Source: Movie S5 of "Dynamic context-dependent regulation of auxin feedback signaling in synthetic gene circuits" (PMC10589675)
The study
The authors rebuild a plant auxin feedback circuit in budding yeast (Saccharomyces cerevisiae) and film populations in microfluidic traps while the medium is switched. The circuit has an activator (MP), a repressor (sBDL) made under negative feedback and degraded with auxin, and the auxin receptor TIR1.

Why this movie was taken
It shows the version with a chimeric activator (MarR-MP, or MPsyn), whose DNA-binding domain comes from a bacterial factor inhibited by salicylate. Here galactose control of MP/TIR1 expression is combined with salicylate control of DNA binding, under dynamic auxin stimulation. Left panel: DIC image of the cells. Right panel: constitutive mCherry in red, marking cells, and destabilised GFP (deGFP) in cyan, reporting circuit output. The printed clock runs from 0 to 2970 min over 298 frames, about 10 min apart. There is no scale bar, and the frames do not mark when the medium is switched; the exact switching schedule for this movie is not given in the text available.

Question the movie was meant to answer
How does deGFP signal behave over time and across the cell population when both activator/receptor expression and activator DNA binding are regulated?

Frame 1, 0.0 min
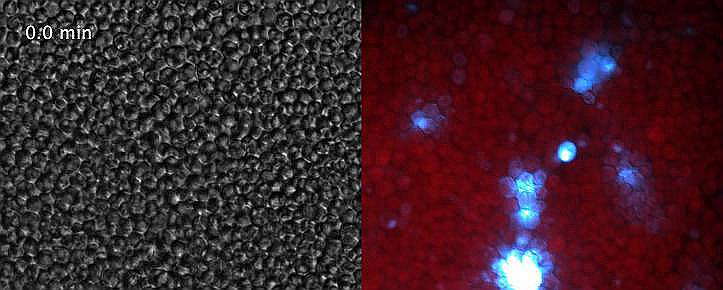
Budding yeast packed wall to wall in a microfluidic trap carry a transplanted auxin circuit. The chimeric activator MarR-MP should bind its target promoter and drive deGFP. Under the same control, it should also drive its own repressor, sBDL, which in plants silences MP by binding it at the promoter. Auxin acts as glue between sBDL and the receptor TIR1, so sBDL is ubiquitinated and destroyed, freeing MP; the sBDL that is then remade restrains the output again. Two further controls lie upstream: galactose sets how much MP and TIR1 the cells make, and salicylate pulls the MarR domain off DNA. Because deGFP is short-lived, its level should follow recent promoter activity rather than accumulated history.

At the start the circuit is off, or nearly so, in most cells: they show constitutive mCherry but little deGFP. This could reflect absent galactose, salicylate, or sBDL repression without auxin, and one frame cannot say which. A few patches of neighbours and one isolated cell are intensely bright. The patches are probably related cells that inherited an active state, or escaped control; the lone cell might instead be dying and autofluorescent. Dim halos around the brightest patches may be scattered light rather than weak expression.

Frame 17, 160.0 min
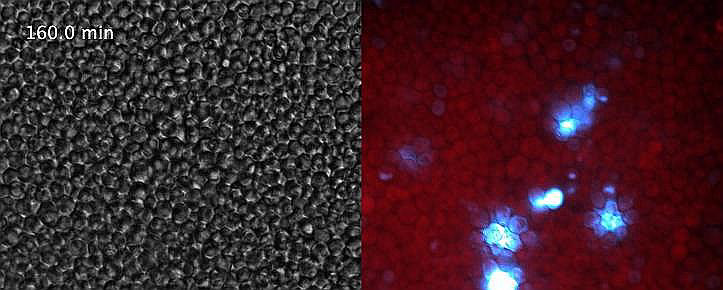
The population stays largely off: most cells keep their mCherry but gain little deGFP. The dim majority does dip together, by about a tenth between roughly 40 and 120 min, and then starts to recover, but one such swing could be a shared response to medium or a change in illumination. Strong activity remains confined to a few clusters, which change independently. The left cluster fades, while the right one loses its dim tail of neighbours as its core brightens. With a short-lived reporter, this suggests that promoter activity differs between lineages, although shifts in focus could contribute.

The cells are probably still growing and dividing. The whole sheet moves toward the lower edge, faster lower down, as expected when proliferating cells push one another out of a trap, and the largest bright cluster is carried out of view.

The isolated bright cell gains a dim partner by 30 min that is intensely bright by 160 min. This is probably a daughter inheriting deGFP or the active state, which makes my earlier idea of a dying, autofluorescent cell less likely, though a neighbour coming into focus is possible.

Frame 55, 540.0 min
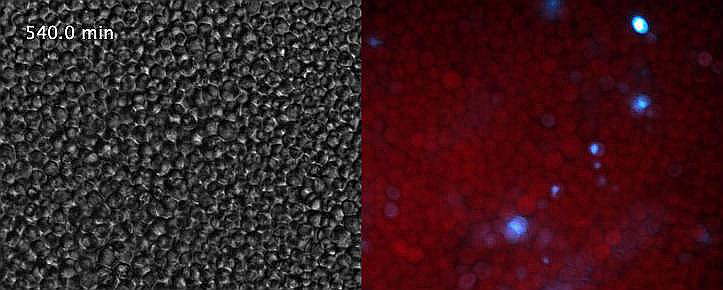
Most cells still keep strong output off, but the field now shows a weak shared rhythm. The dim majority's deGFP rises and falls together by several percent, peaking near 30, 170, 310 and 440 min, about 135 min apart, with no matching swing in mCherry. Such even spacing suggests an outside pacemaker, perhaps pulsed medium acting on the circuit, although rhythmic excitation light could imitate it. Which control holds most cells low remains unreadable.

The starting bright groups disappear mainly by transport. The sheet streams out of the lower edge and speeds up along the way; that stretching matches an area doubling of roughly 9 h, so growth continues. The upper group, however, truly weakens before leaving, shrinking to a single dimmer spot. Its members have probably lost promoter activity, and deGFP decay would then clear them, with dilution helping if they divide.

Meanwhile, isolated cells brighten. One near the top right goes from a faint spot at about 350 min to intense by 480–540 min, without its neighbours following. This could be rare escape from repression or a stressed, autofluorescent cell.

I should soften the inheritance idea: the bright pair gains no clear bright descendants before exiting around 410 min, so slow-growing or dying cells remain possible, and the rosettes may be light scattered through neighbours.

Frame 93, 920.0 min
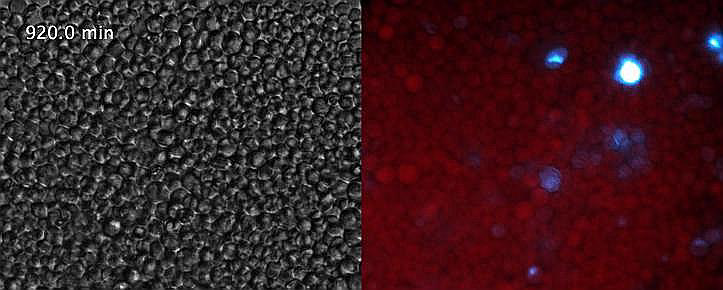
Most of the population still holds the output low, but the shared rhythm persists: deGFP across the field peaks again near 570, 690 and 830 min and dips between, by about 7% either side of the mean in the darkest areas and more in brighter ones. mCherry and transmitted-light sharpness do not follow, so bulk fluorescence loss and focus drift are unlikely causes. Cells answering periodic medium pulses would look like this, as would a lamp fluctuation confined to the deGFP channel.

The exceptional upper-right cell keeps intensifying and becomes rounder, yet leaves no comparably bright progeny while the sheet keeps flowing downward. If its signal is deGFP, it must be making the reporter continuously or clearing it poorly. Slow or arrested division seems likely, but death-related autofluorescence remains possible.

Other bright cells confine their signal to a spot or crescent beside a dimmer remainder, including one that brightens near the top from about 730 min. Soluble deGFP should fill the cytoplasm and nucleus, so these may be aggregates, cytoplasm squeezed by a large vacuole, or damaged cells. They are weak evidence for circuit activation.

The diffuse patches come and go, edged by neighbours' outlines, and are probably out-of-focus light rather than newly activated lineages.

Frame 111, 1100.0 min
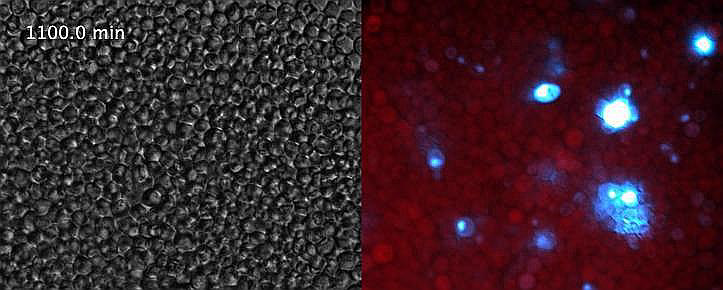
More cells now raise deGFP, as scattered individuals and one local group; the strongly active share of the field grows from about 0.8% to 3.9%, while most of the sheet stays low. The weak shared rhythm continues beneath this, with peaks near 970 and 1100 min, but its few percent cannot account for the large local gains. Those look like a minority of sensitive cells responding, or chance escape from repression.

The strongest gain is in the right-hand patch, which brightens steadily from 920 min and shows two compact bright cells by 1100 min. That weakens my dismissal of the diffuse patches: this one has a persistent, strengthening source. It may be a few related cells making more deGFP, partly below the focal plane, with neighbours lit by scatter. Cells rising into focus could add to it.

The oval cell near the top, once bright only at one end, now glows nearly throughout around a small dark area, probably a vacuole. This favours soluble reporter over an aggregate. A small bright body appears beside the most intense cell by 1070–1100 min, perhaps a bud or a neighbour. Downward flow continues, so the population is probably still growing.

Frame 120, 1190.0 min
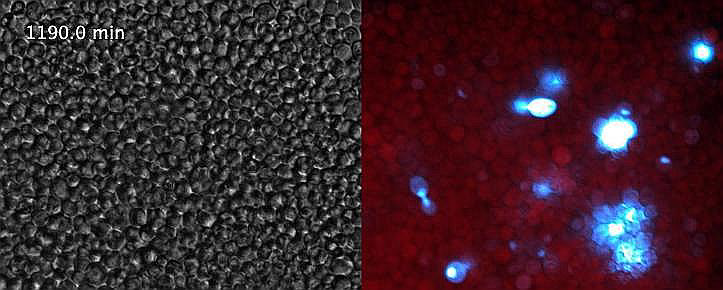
The population still keeps strong output off in most cells, but the few active groups now look more like growing lineages than isolated damaged cells. The right-hand patch brightens and spreads. Its lower half gains compact bright spots by 1160 min, and by 1180 min it separates into about three lobes. Related cells are probably keeping the promoter active as they divide and push apart, though some may be rising into focus.

The oval cell near the top becomes almost uniformly bright, and by 1120 min a partner glows at its left end and strengthens. The partner shows as a blurred glow rather than a small crisp sphere enlarging, so a neighbour switching on slightly below focus is at least as likely as a bud sharing its deGFP. A left-hand cell now forms a dumbbell with its brightest signal at the junction, perhaps a mother–bud pair or two overlapping cells.

The small body beside the most intense cell dims instead of growing, so my bud suggestion there looks unlikely. The large gains remain local, with no jump across the sheet.

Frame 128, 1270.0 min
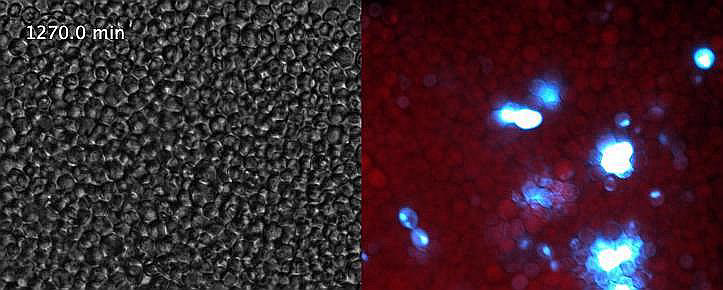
The active minority keeps strengthening and gains a few members, while most cells still hold the output low. Strongly active area reaches its highest level so far, about 6% of the field, near 1250 min. The slow, uneven gain suggests promoter activity set lineage by lineage, on top of the weak rhythm that the whole field shares.

The right-hand patch intensifies as its separate bright cores merge into one saturated mass, even as flow carries its lower lobe out of view. The oval cell's partner brightens until the two nearly match. A mother and bud sharing deGFP would look so, but its blurred edge leaves independent activation of a neighbour equally possible.

The left-hand dumbbell resolves into two rounded cells. Its signal, once concentrated at the junction, now lies in both bodies, favouring a dividing pair over chance overlap. Large vacuoles may confine the deGFP-filled cytoplasm.

I wrote that the small body beside the most intense cell was dimming; it now brightens and separates as a cell with a bright spot, so a departing daughter is again possible. The dim central patch widens, probably mixing weak expression with scattered light.

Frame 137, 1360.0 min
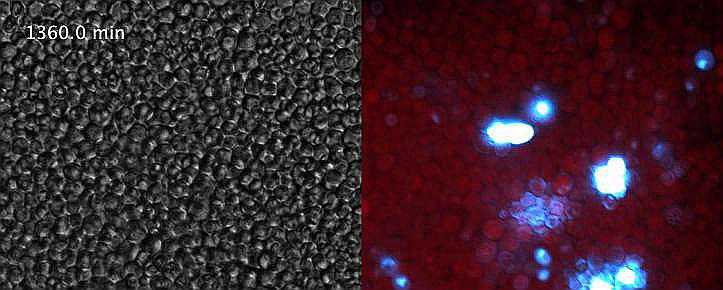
Active cells now diverge: some keep the output saturated while others lose it, and most of the sheet stays low. The far upper-right cell fades from saturation to a dim body with a residual bright spot, mostly after 1320 min and almost in place. Its border stays sharp, so it has not left focus. It has probably stopped making deGFP, and degradation is clearing it, though a dying cell could also lose its reporter.

Over the same period, the oval pair fills to near-equal saturation, and the most intense source becomes clearly lobed. That source probably now comprises several active cells rather than the single arrested cell I proposed. The small body above it fades almost completely, so it gives little support for an inherited active state. Opposite courses in cells bathed by the same medium point to differences inside the cells.

The central patch loses its bright core and resolves into adjoining cells with weak, fairly even signal. This favours low deGFP in a local lineage over scattered light alone, perhaps through falling promoter activity plus dilution by division. Flow continues to carry the lower groups out.

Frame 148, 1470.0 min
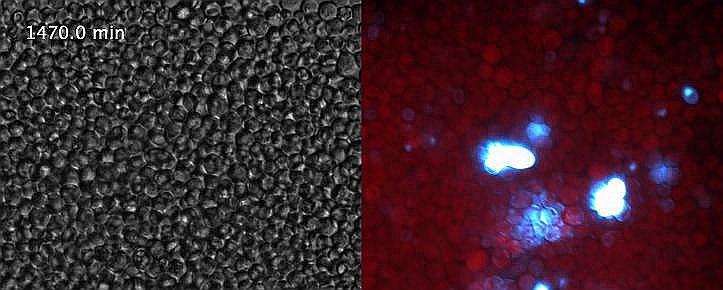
Strong output stays off across most of the sheet, and the active cells still change independently. The oval pair stays saturated while its left end broadens, with a rounded lobe showing along its edge by 1470 min. That is probably a new bud or an adjoining daughter sharing deGFP. The source just above it weakens, but as a widening blur crossed by neighbours' outlines, so sinking below focus is more likely than promoter shut-off.

Near the right edge the contrast is clear. The previously fading cell stays sharp and drops almost to background by 1400 min, leaving a faint outline, as expected when deGFP synthesis stops and a short-lived reporter is cleared. The compact source that brightens after about 1440 min is a separate cell just below, which already held a weak spot while the first was fading; a neighbour switches on as this one switches off.

I should correct my reading of the central patch: the sharp neighbours, including one strongly mCherry-positive cell, move downward past a glow that moves much less. A slower-moving active source below the focal plane, lighting the cells above it, now seems more likely than a weakly expressing lineage. The large lower group leaves with the flow, so its loss is not silencing.

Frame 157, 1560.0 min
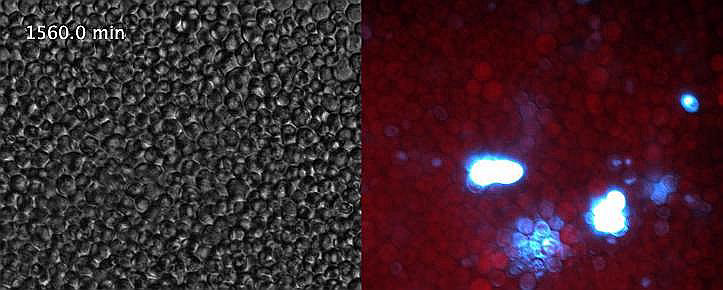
The population still holds deGFP low in nearly every cell, while neighbouring active cells move in opposite directions, so local history seems to set strong output. The saturated pair keeps its output. The source just above it fades almost to background by 1560 min, but it remains a broad glow with other cells' outlines across it, so it is probably sinking below focus, and it says little about promoter shut-off.

The sheet also slows: in its lower half, cells now stream out at little more than half the speed of around 900–1000 min. Growth upstream may have eased, or packing in the trap may have changed.

Near the right edge, the once spot-like signal spreads through most of one oval cell, favouring soluble deGFP rising within it. Small cells with bright spots appear above the lobed group from about 1500 min; newly active, stressed or newly in-focus cells are all possible.

The lobe on the saturated pair does not enlarge; only a faint outline remains, so it was probably a neighbour lit by scatter rather than a bud. I also overstated the central patch's slow source: its glow now moves down with the adjoining mCherry-rich cell, so weak expression in that group is again plausible alongside light from below.

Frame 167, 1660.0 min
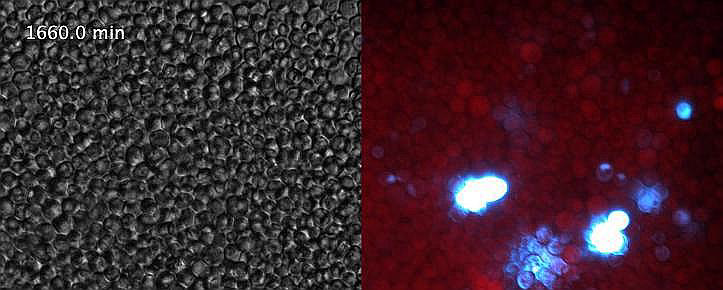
The circuit stays off in nearly every cell, and the few active cells still follow separate courses. The weak shared rhythm is also hard to see here, with no clear peak in this interval, as though whatever paced it had less effect for now. Outflow stays near its slowest. The saturated cells keep their output as crowding turns them. By 1660 min the left-hand pair is tilted, with a lobe at its lower end, while a rounded cell stands out more clearly from the right-hand group. Division could produce either shape, but no bud is seen growing, so cells sliding apart is at least as likely.

The small cell above that group now concentrates its signal in a crescent, clearest after 1640 min, probably because a large vacuole confines the cytoplasm, although cell damage is possible. The cell near the right edge becomes rounder and somewhat dimmer, perhaps from falling deGFP or a focus change.

In the lower patch, an upper-left cell loses its glow between about 1590 and 1630 min while its neighbour stays lit. This swings the balance back toward light from an active source below, though rapid deGFP turnover could also explain it.

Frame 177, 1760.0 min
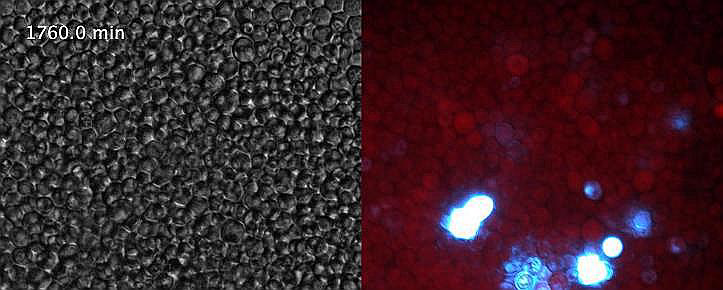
The output stays off in nearly every cell, and the few active cells still show no coordinated change. The rounded cell on the right-hand group pulls clear between about 1690 and 1760 min and stays saturated. Because deGFP is short-lived, it is probably sustaining its own expression, although saturation could hide a moderate decline. This supports a cluster of individually active cells, but sliding apart explains the separation as well as division does.

The cell near the right edge keeps a compact signal until about 1710 min, then becomes a weak, blurred glow crossed by neighbours' outlines by 1730–1760 min. That pattern favours sinking below the focal plane, perhaps with some deGFP loss, so its fading is poor evidence for promoter shut-off.

The crescent-bearing cell's signal shifts from one edge toward its interior and broadens. Cell rotation or vacuole remodelling could do this; a mobile inclusion remains possible. Continuing flow carries the lower patch partly out, so its shrinkage is not silencing.

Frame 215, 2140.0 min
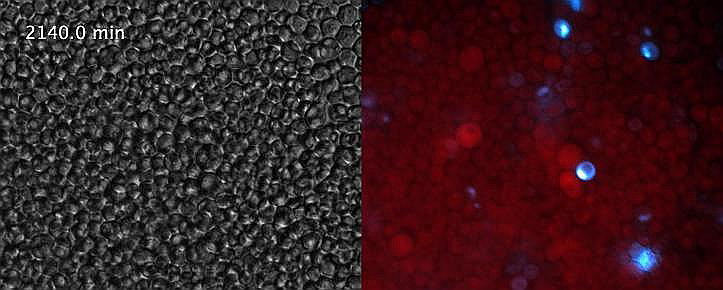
The population's most active cells have gone, and a new set of individuals is switching on, while most cells still hold the output low. Strongly active area falls from nearly 5% to about 0.1% of the field by 2020 min, mainly because flow carries out the right-hand group and then the saturated pair, the pair by about 2010 min; that loss is not silencing. The vacuolate cell, by contrast, goes from a clear ring around a dark interior at 1890 min to almost background by 2010 min while still in view. It stays sharp until near the end and halves about every 30 min, far faster than growth could dilute it, so shut-off with deGFP turnover is the likely cause. A comparable yeast GFP–PEST reporter has a half-life below 30 min (PMC7136757).

The shared rhythm is clear again, with field-wide peaks near 1930 and 2060 min. From about 1950 min, several well-separated cells strengthen much further. One beside mCherry-rich neighbours goes from a spot to a crescent to a nearly filled cell by 2140 min, as expected if soluble deGFP accumulates around a large vacuole. Others brighten near the top, along with the lower-right patch. A few sensitive cells may be reading a shared change strongly, but chance activation or focus drift remains possible.

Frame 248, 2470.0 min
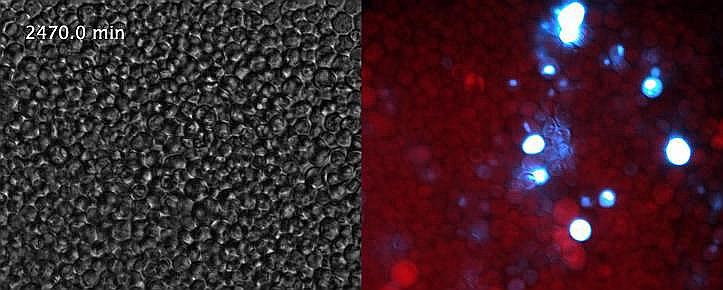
A small set of cells now drives the circuit output strongly, several rising over the same few hours, while most of the sheet stays low. The dim majority keeps only its weak rhythm, peaking near 2200, 2330 and 2460 min, with little lasting rise. If these cells share a cue, they differ greatly in sensitivity; chance escape remains possible, and no switch is marked.

The cell near the right edge goes from faint at 2200 min to a crescent at 2250 min and saturated by 2360 min. The central cell and the one beside mCherry-rich neighbours follow more slowly. Soluble deGFP is probably accumulating around vacuoles until glare hides them. None of these three gains a clearly bright daughter, so slow or arrested division may reduce dilution, and stress or death remains possible.

The response is not uniform: an upper cell brightens until about 2360 min, then retains mainly a compact spot, and the central cell's small partner shrinks to a crescent. Deactivation, damage or focus could explain both. The growing central haze, crossed by cell outlines, probably comes from below; the lower-right patch simply flows out.

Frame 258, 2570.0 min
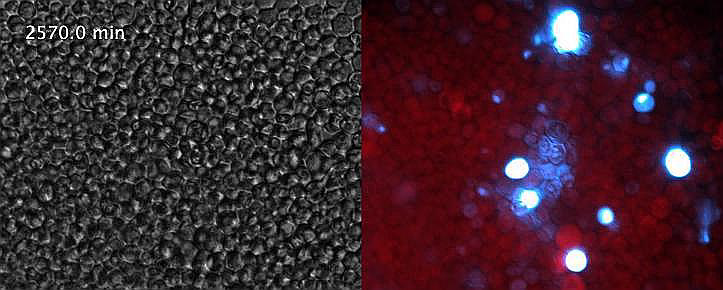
The circuit output now stays high in a few committed cells and decays in weaker ones, while most of the sheet remains off. The three saturated cells hold their deGFP over 100 min. With a short-lived reporter this probably means continued synthesis, though saturation hides moderate change and slow clearance in unhealthy cells is possible. The mCherry-rich cells beside the lowest one still show no deGFP, so shared medium does not give neighbours a shared state.

Several small cells go dark. One below the top cluster fades to near background by about 2540 min, and so does the faint companion of the moderately bright cell just above the lowest saturated one. The small partner above the central cell, already a crescent, is nearly gone by 2500 min although the central cell stays saturated. Shut-off plus deGFP turnover fits all three, as does loss of focus. If the central two are mother and daughter, they no longer share a state.

A separate source below the central cell, under a blurred group, sharpens and strengthens instead. The central cell slides away from the haze, which persists with cell outlines across it. That makes another source below the focal plane more likely than glow from this cell, though weakly expressing cells may contribute.

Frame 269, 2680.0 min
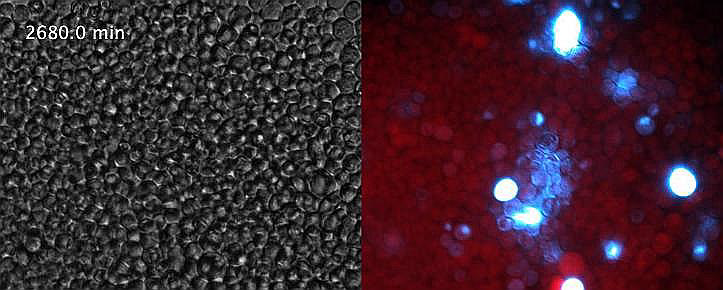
The circuit output keeps splitting into two fates: the most active cells hold saturated deGFP while a moderately active one shuts down, and most of the sheet stays off. The upper-right spot-bearing cell and the small cell touching it dim together from 2570 to 2680 min. Their outlines stay fairly crisp, favouring loss of promoter activity and deGFP turnover over sinking out of focus. Because they fade in parallel, they may be mother and daughter sharing a state.

A small cell above the central haze does the opposite, brightening to a compact source mainly after 2640 min, so a shared medium change alone cannot explain both. The haze strengthens and barely moves as bright cells flow past, again suggesting a source below the focal plane. The lower-right cell blurs as it dims, so focus is likelier there. The lowest saturated cell is leaving by flow, not switching off.

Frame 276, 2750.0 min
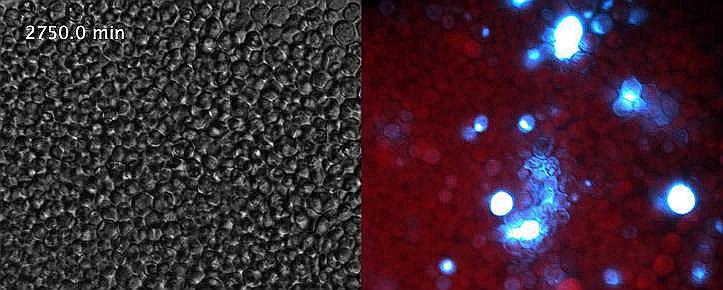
The circuit is switching on in several separate places at once, although most of the sheet still holds deGFP low. Two small cells above the central haze go from faint to strongly lit, mostly by 2720–2740 min, each with a bright region inside a dimmer body, probably cytoplasm beside a vacuole. A cell near the lower left fills similarly, and the upper-right patch and cells around the saturated top group strengthen. The gains surround a peak of the weak field-wide rhythm near 2720 min, which fits a shared change that only sensitive cells amplify, but chance escape or focus drift remains possible.

The spot-bearing cell shrinks to a weak spot and is nearly lost by 2740 min, its signal halving every 20–30 min. The spot becomes smaller rather than blurrier, so shut-off with deGFP turnover remains the better reading, although its outline also fades and sinking may contribute. The large saturated cells still in view persist, while the lowest has left by flow.

I overstated the haze's stillness: it now shifts downward with the adjoining saturated cell, making weakly expressing cells plausible contributors alongside light from below.

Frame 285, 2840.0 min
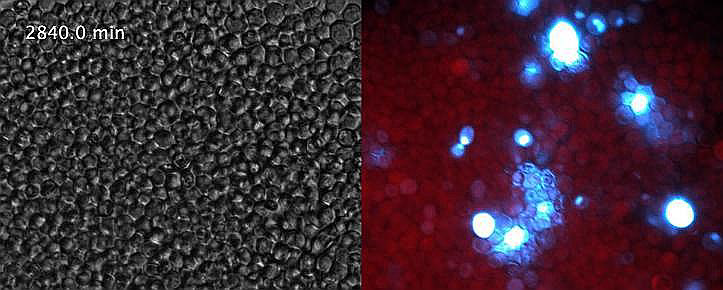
The circuit output continues in the cells already active, while most of the sheet still keeps deGFP low. The two large saturated cells persist as flow carries them along, probably through continued synthesis. The upper-right patch gains most, developing a saturated core by 2840 min; its petal-like surround is probably neighbours scattering light from one strong cell, although some may express weakly.

Within the central group, an upper cell or small cluster brightens from about 2800 min, whereas the lower core shrinks from an elongated mass to a more compact source. Separate sources, each following its own promoter activity, fit this better than one diffuse glow, though focus shifts could contribute.

Both small cells that switched on above the haze keep their output. The left one resolves into two touching bodies with the brightest deGFP at their junction, and its lower body, only a dim smear at about 2730 min, brightens steadily by 2840 min. This may be a mother–bud pair or a neighbour coming into focus; the body sharpens as well as brightens, so I cannot call it growth yet. The lower-left cell leaves by flow by about 2810 min, not by silencing.

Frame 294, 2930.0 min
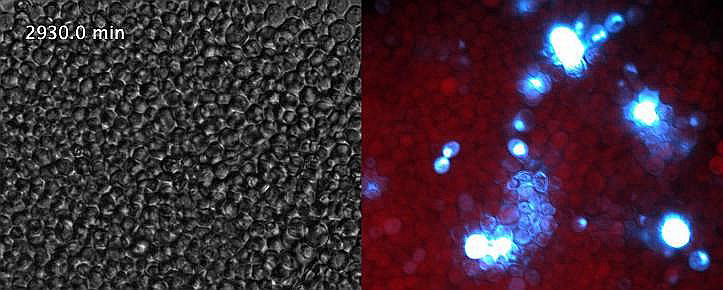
The circuit's active minority gains output in several places, while most of the sheet still holds deGFP low. The upper-right core widens and brightens, and a cell beside the top saturated group strengthens. A new spot-bearing cell appears just above the small central cell by 2870 min and persists, either switching on or rising into focus. Loosely timed gains like these leave a shared medium change possible, but do not identify one.

In the two-bodied cell, the lower body enlarges and fills with deGFP until it nearly matches its partner. This makes the mother–bud reading I held back on more likely, with shared or inherited reporter, although rotation could mimic growth.

The central group again diverges: its middle core fades by about 2870 min, whereas the lower source strengthens and its glare merges with the adjoining saturated cell. The middle core's loss is fast enough that a focus shift rivals promoter shut-off plus deGFP turnover. Downward flow continues, so the population is probably still growing.

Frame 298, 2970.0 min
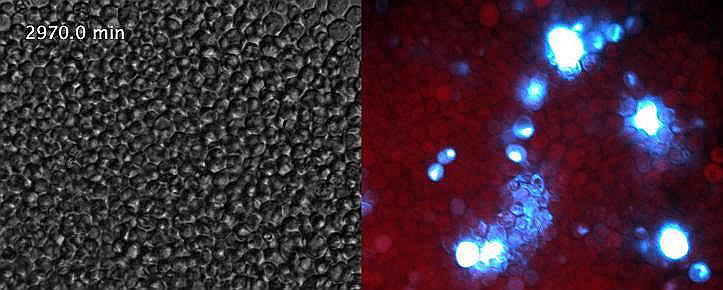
The circuit ends with more of the field strongly active than at any earlier time, about 10%, yet still as a minority on separate courses while most cells hold deGFP low. The cell above the small central one fills from a spot to a rounded body with a bright crescent, favouring soluble deGFP accumulating beside a vacuole over an inclusion, although rotation or rising into focus could contribute. The small isolated cell lower in the sheet instead dims steadily to a faint spot, through turnover after shut-off or loss of focus.

The two-bodied cell's halves draw apart, and their brightest signal leaves the junction. That fits a daughter separating with shared reporter, though sliding neighbours would look alike. The large saturated cells persist.

Over the whole movie, two layers of behaviour coexist. The field shares a weak deGFP rhythm of about 135 min, steady in phase, faint around 1400–1750 min and absent from mCherry. Far larger cell-to-cell differences ride on it. Without the switching schedule, I cannot assign either the rhythm or the late gains to galactose, salicylate or auxin.

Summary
In this circuit, MarR-MP should activate deGFP and its own repressor, sBDL. Auxin lets TIR1 capture sBDL for degradation, galactose sets MP and TIR1 supply, and salicylate should release MarR-MP from DNA. Most cells retain mCherry but hold deGFP low throughout, and the darkest areas show little lasting rise. Strong output comes from a minority in three waves. It covers about 4% of the field at the start, 6% near 1250 min and 10% at 2970 min, falling below 1% near 500 and 2020 min. Flow explains much of the losses: the sheet stretches and streams downward throughout, consistent with growth at an area doubling of roughly 6–10 h, slowest to leave around 1550–1700 min. Some cells truly shut off, such as one fading in place and in focus by 1400 min and another halving about every 30 min from 1920 to 2010 min. Beneath these waves, the whole field shares a weak deGFP rhythm of about 135 min.

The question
The movie answers this partly. Over time, deGFP has a shared component: it rises and falls together across the field, about 7% either side of the mean, holding its phase for nearly 50 h. The rhythm is faint around 1400–1750 min. Neither mCherry nor transmitted light follows it, and the paper's other four movies lack this period. Periodic medium pulses, perhaps auxin, are a likely cause, but its similar relative size in dim and bright areas also fits fluctuating excitation light. Across the population, output is very uneven: neighbours often follow opposite courses (1470, 2510 and 2680 min). By contrast, the movie with galactose control alone shows the typical (median) signal swinging several-fold. Here the large changes stay in a minority, as tighter dual control might produce, though display scaling may differ between movies. Without marked switches, I cannot separate galactose, salicylate and auxin effects.

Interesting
1. The 135-min rhythm suggests that even apparently dark cells weakly read a shared input. Confidence: high that it is in the deGFP channel, low to moderate that it is the circuit. Test: align it with the valve log, and film a constitutive GFP strain under the same lamp and medium programme.

2. Touching cells sometimes share a fate and sometimes split: one pair fades together (2570–2680 min), while a small cell loses its signal beside a partner that stays saturated (2420–2510 min). Daughters may inherit reporter or promoter state only briefly. Confidence: moderate for the changes, low for kinship. Test: a bud-neck marker, with photobleaching of one daughter to separate new synthesis from inherited deGFP.

3. mCherry-rich cells beside a saturated cell show no deGFP (2570 min), and saturated cells persist for hours without clearly bright progeny (2360–2970 min). Activator, TIR1 or repressor levels, circuit loss or cell damage could differ. Confidence: moderate for the mismatch, low for cause. Test: tag MP, TIR1 and sBDL in single cells, add a viability dye, then sort, genotype and regrow bright and dark cells.

